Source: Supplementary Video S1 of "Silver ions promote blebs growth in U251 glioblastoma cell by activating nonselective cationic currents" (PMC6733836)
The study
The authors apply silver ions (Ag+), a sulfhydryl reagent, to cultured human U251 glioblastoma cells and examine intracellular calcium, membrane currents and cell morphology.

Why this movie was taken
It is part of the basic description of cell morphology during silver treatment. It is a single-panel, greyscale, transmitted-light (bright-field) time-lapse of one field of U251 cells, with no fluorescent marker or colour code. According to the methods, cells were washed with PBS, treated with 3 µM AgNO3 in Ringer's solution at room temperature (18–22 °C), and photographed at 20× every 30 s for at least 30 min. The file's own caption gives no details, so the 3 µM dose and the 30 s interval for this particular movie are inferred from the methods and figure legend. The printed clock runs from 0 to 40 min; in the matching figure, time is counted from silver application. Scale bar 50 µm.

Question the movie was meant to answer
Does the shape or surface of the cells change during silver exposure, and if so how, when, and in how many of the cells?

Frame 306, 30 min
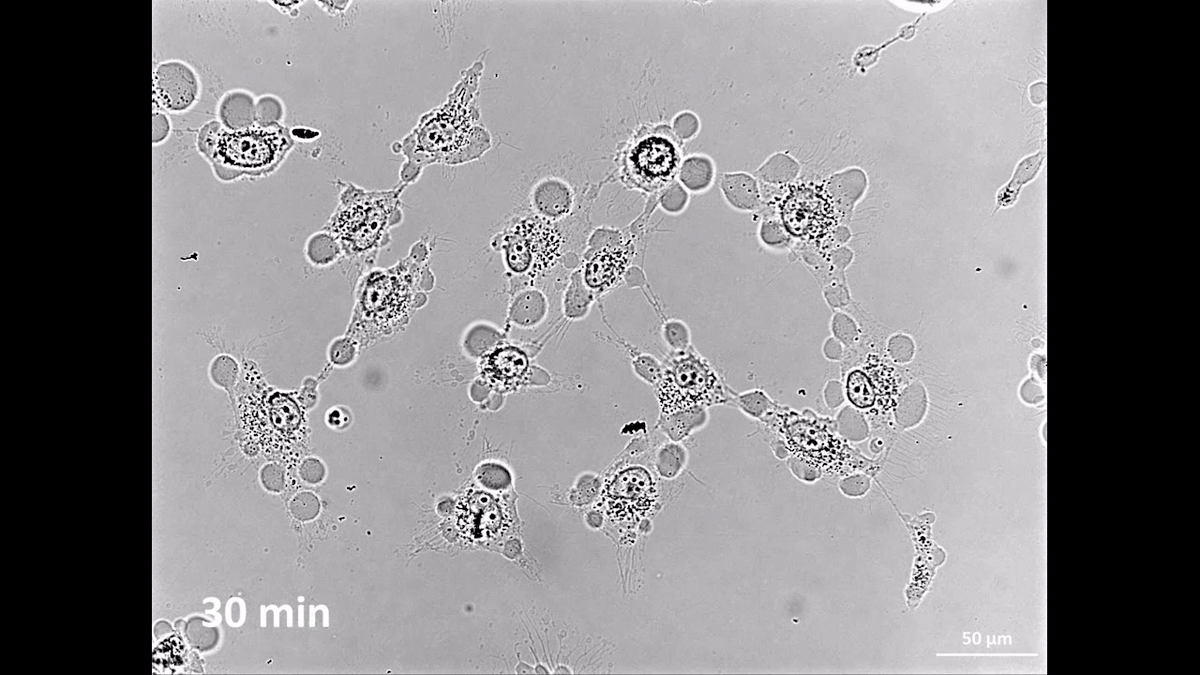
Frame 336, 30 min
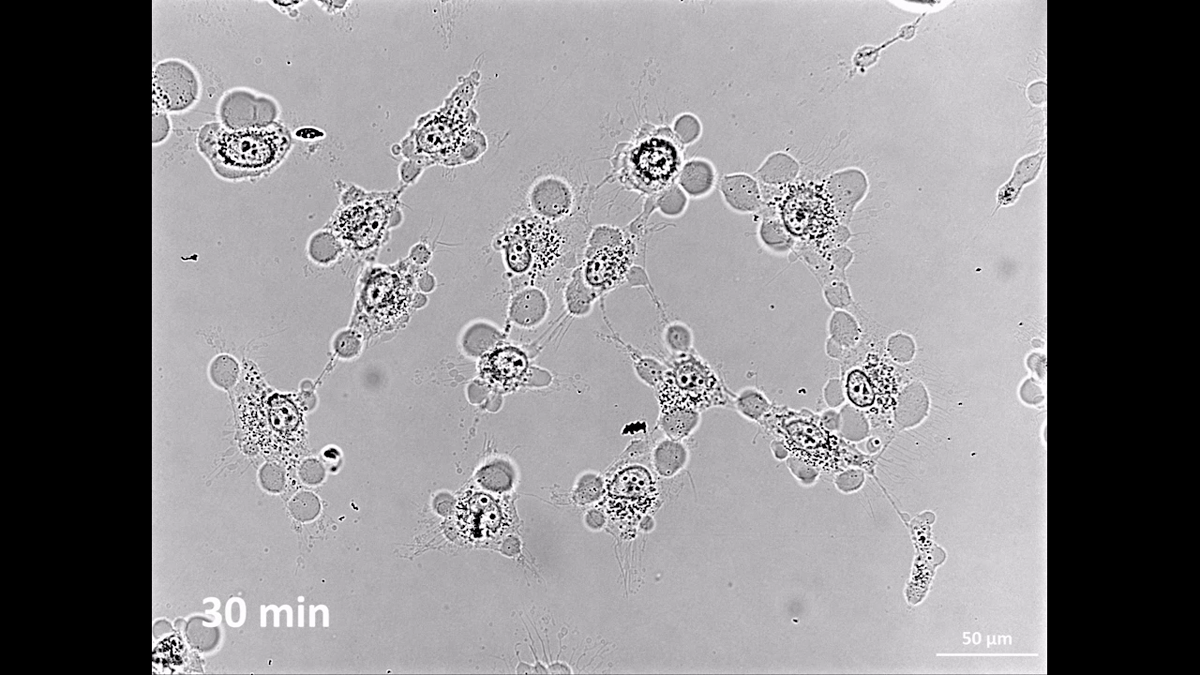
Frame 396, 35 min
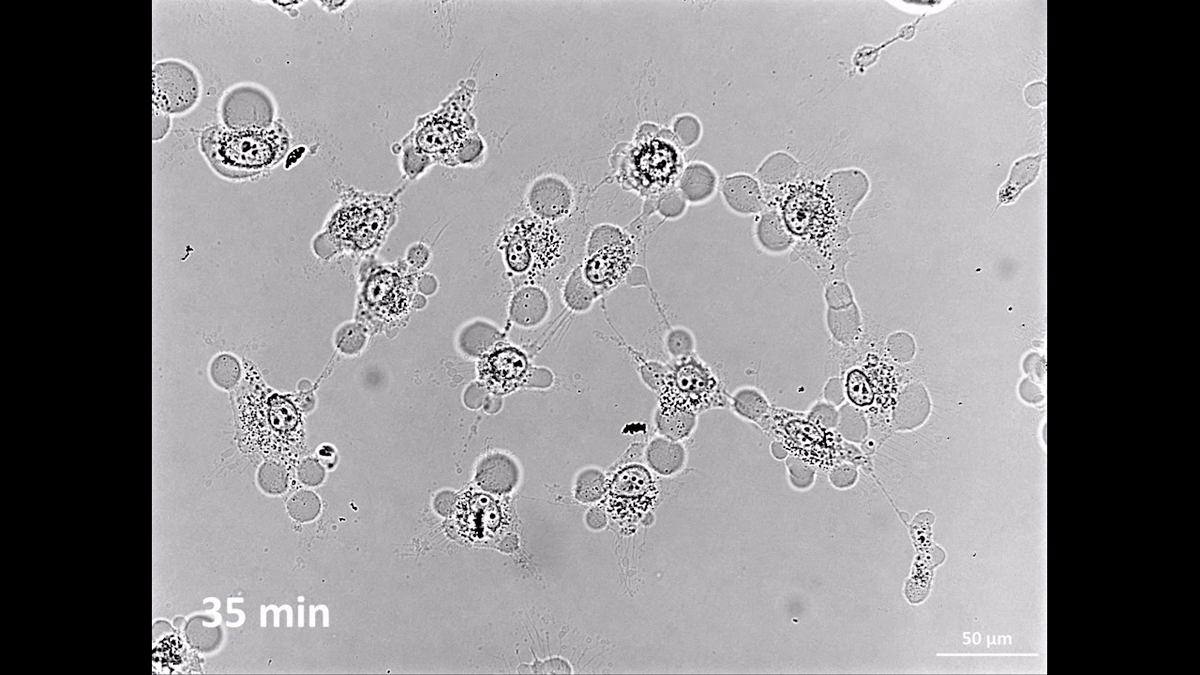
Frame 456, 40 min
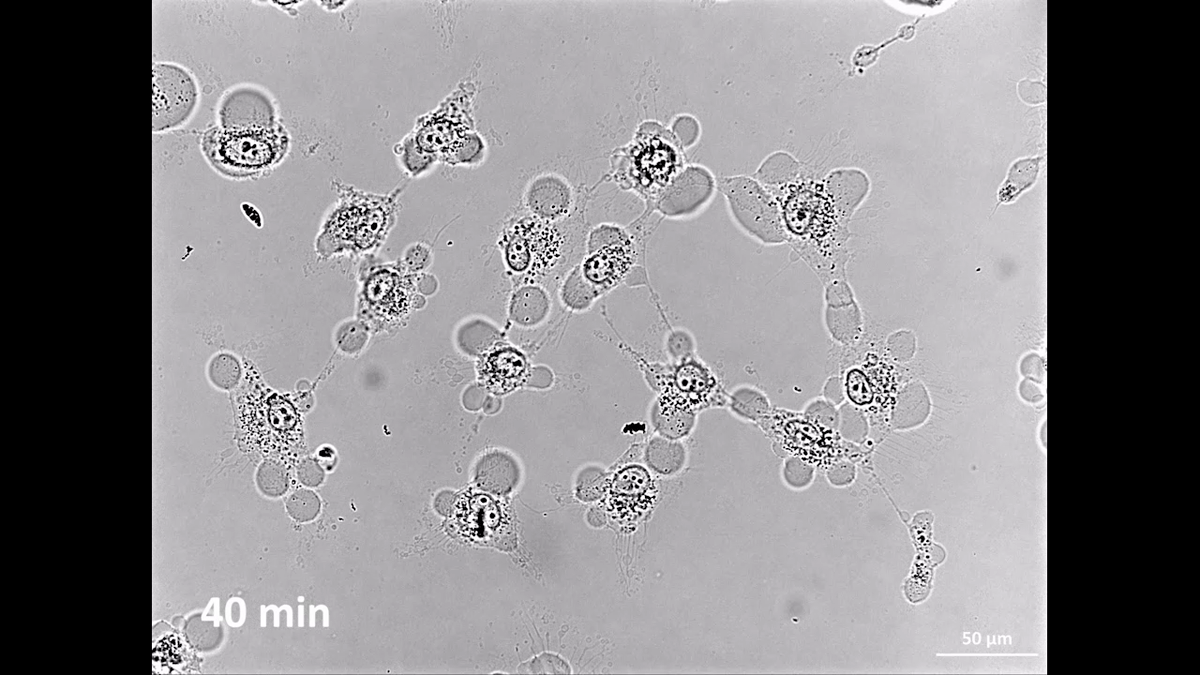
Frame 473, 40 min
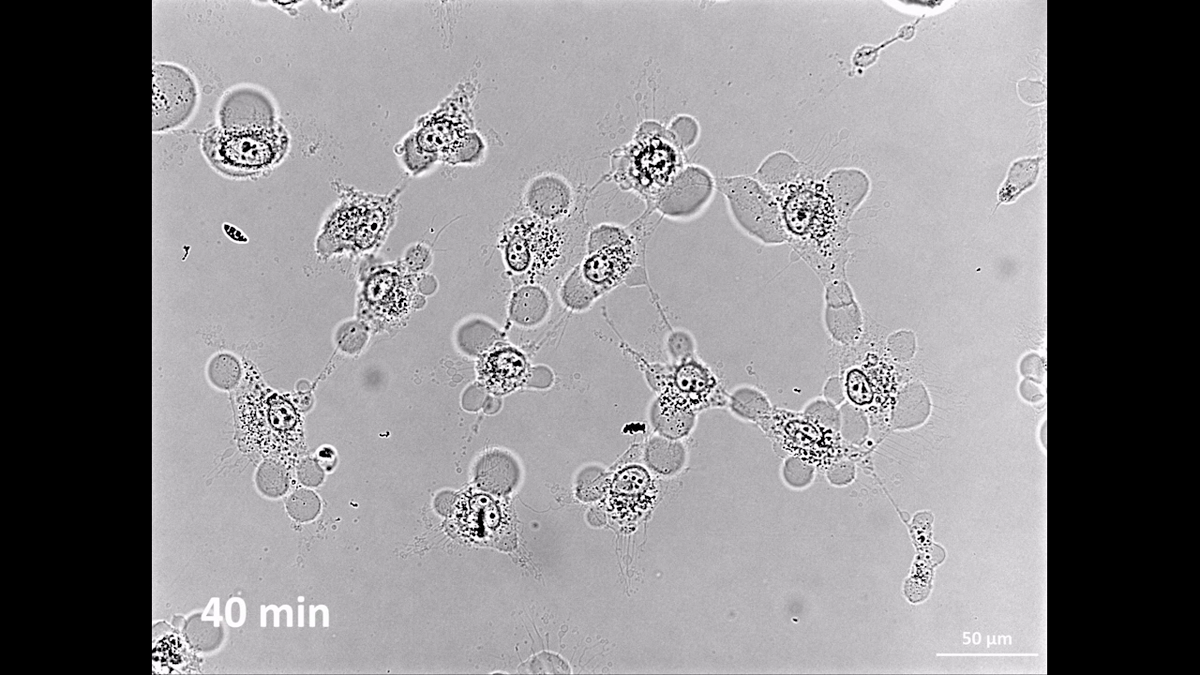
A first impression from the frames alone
Neighbouring large blebs on one cell merge late, sometimes leaving an internal seam. Seen: separate domes become one smooth outline. The upper-left pair, distinct for over 20 min, joins from about frame 330, and its cleft disappears by about frame 370 while a faint line stays inside. The other mergers follow after about frame 395. Granules stay mostly in the cell bodies. Known: ordinary blebs rebuild actin and retract within minutes, so side-by-side merging of long-lived blebs is not the standard cycle. Inference: membrane–cortex links between neighbours peel until two cytosol-filled cavities become one. The seam may be leftover cortex or a membrane fold. This is a route to giant blebs that needs no new water or renewed contraction.

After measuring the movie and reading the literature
Silver-induced blebs on one cell join up
On four silver-treated brain tumour cells, neighbouring long-lived membrane bubbles joined into bigger ones, and the paper's own text already describes this using the same movie.

What cannot be tested comes first. The movie has no membrane, actin or cytosol marker and no 3D, and the paper has no second movie. The cause of merging, continuity of the interiors and the nature of the seam are therefore inference. One added test also went against a simple story: at least three other same-cell bleb pairs that touch or nearly touch stayed separate to the end.

What is seen is sound. Silver-treated U251 cells carry large blebs that do not retract. In 4 of 4 pairs named by the first reader, two domes become one. In the best-resolved pair, on the upper-left cell, the bright cleft is lost between two images 30 s apart at about 32 min; the outline then rounds over four to five minutes until one circle fits to under half a pixel. Pairs on the flat and left-edge cells open at 39.5-41 min, with local change well above every control area. The compact-cell step, z 7.8, only just exceeds the 6.7 reached by a blank patch, so its timing leans on the images.

A stationary line at the old cleft lasts more than 13 min in the upper-left cell; it is clear in 1 of 4 mergers. It does not shape the outline, so a complete wall is unlikely but not excluded. Merging is not only late: small blebs on the same cell combine from about 7 to 12 min.

The likeliest mechanism is detachment of an anchored strip between blebs that already share one cell's membrane and cytosol. Bilayer fusion is the main rival. Contacts between apparent neighbours on different cells did not merge (0 of 3), but that does not separate the two, since same-cell contacts also persisted.

The claim that merging needs no new water is not shown either way. On a spherical assumption the merged dome holds 43-57% more volume than its two parents, while four well-fitted unmerged blebs changed by -3 to +28% over the same interval. Ordinary swelling may explain part of the rise.

The main result is not new. The source paper states that blebs "tended to fuse together during time forming big blebs", citing this video and Fig. 6A, and that some blebs grew without fusion. Figs 6, 7 and Supplementary Figs S1, S4 and S5 were viewed; none quantifies fusion. What remains new is a 30 s opening, a rounding time and one seam. Ten searches of titles and abstracts found no closer paper. A bleached cytosolic dye with membrane and actin markers in 3D would decide the mechanism.

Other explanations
(a) Two intact blebs overlapping in projection. Against: in the upper-left pair one circle fits to under 0.5 px and the right edge moves inward as the cleft vanishes. For: no 3D. About 0.04.
(b) True bilayer fusion where touching blebs meet. Not excluded. Three apparent two-cell contacts did not fuse, but nor did at least 3 same-cell ones, so this does not separate the mechanisms. About 0.25.
(c) One lobe draining through the cell body into the other. Against for the upper-left pair: the cleft itself opens. About 0.06 for the four; about 0.4 for the right-hand chain.
(d) Focus, stage or encoding artefact. Against: no whole-field jump at 321, 396, 406 or 411, and mergers are local. For caution: the blank patch has z 6.3 at 406>411 and one control bleb z 4.5 at 411>416, cause not traced; the shape change itself is plain in the images. About 0.01.
(e) The line is a complete wall. It does not shape the outline, but bright-field cannot exclude it. About 0.05.

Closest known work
Nearest: PMC6733836, the source (opened). Same movie, same event, called fusion. Left as new: only timing (30 s opening, about 4-5 min rounding in one pair), one stationary seam, and a count of contacts that do and do not merge.
PMC3513597 (opened, keyword passages): Na+ influx, swelling and weakened membrane-cytoskeleton links in oncotic blebbing; no bleb merging in the passages returned.
PMC5709380 (opened, keywords): bleb model with rupture of bilayer-cortex adhesion (abstract); no match for merging words.
PMC3989058 (opened, keywords): review, cortex tearing and delamination; no merging in the passages returned.
PMC8293990, PMC4807848, PMC7177368, PMC12338662, PMC3758302 (opened, keywords): no bleb-bleb merging in the passages returned.
Ten searches found no closer paper; they match titles and abstracts only.

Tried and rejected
Same-cell versus different-cell rule: dropped, because same-cell contacts also persist. "Fluid must enter because of merging": weakened, because unmerged blebs swell too. My earlier statement that control blebs show no outlier at merger steps was too strong: z 3.6 at 326>331, 4.5 at 411>416, and 6.3 in a blank patch at 406>411. Sudden step in the right-hand chain: not above controls. "Merging is only late": rejected. Whole-field splice or focus jump: none at the mergers. Technical: first label crop and row-wise outline failed, replaced at; whole-pair area missed the compact-cell merger, a cleft-sized area finds it; changes at 241-251 on the upper-left cell precede the merger and were not traced; solidity falls again to 0.978 at frame 471, where the traced outline is ragged.

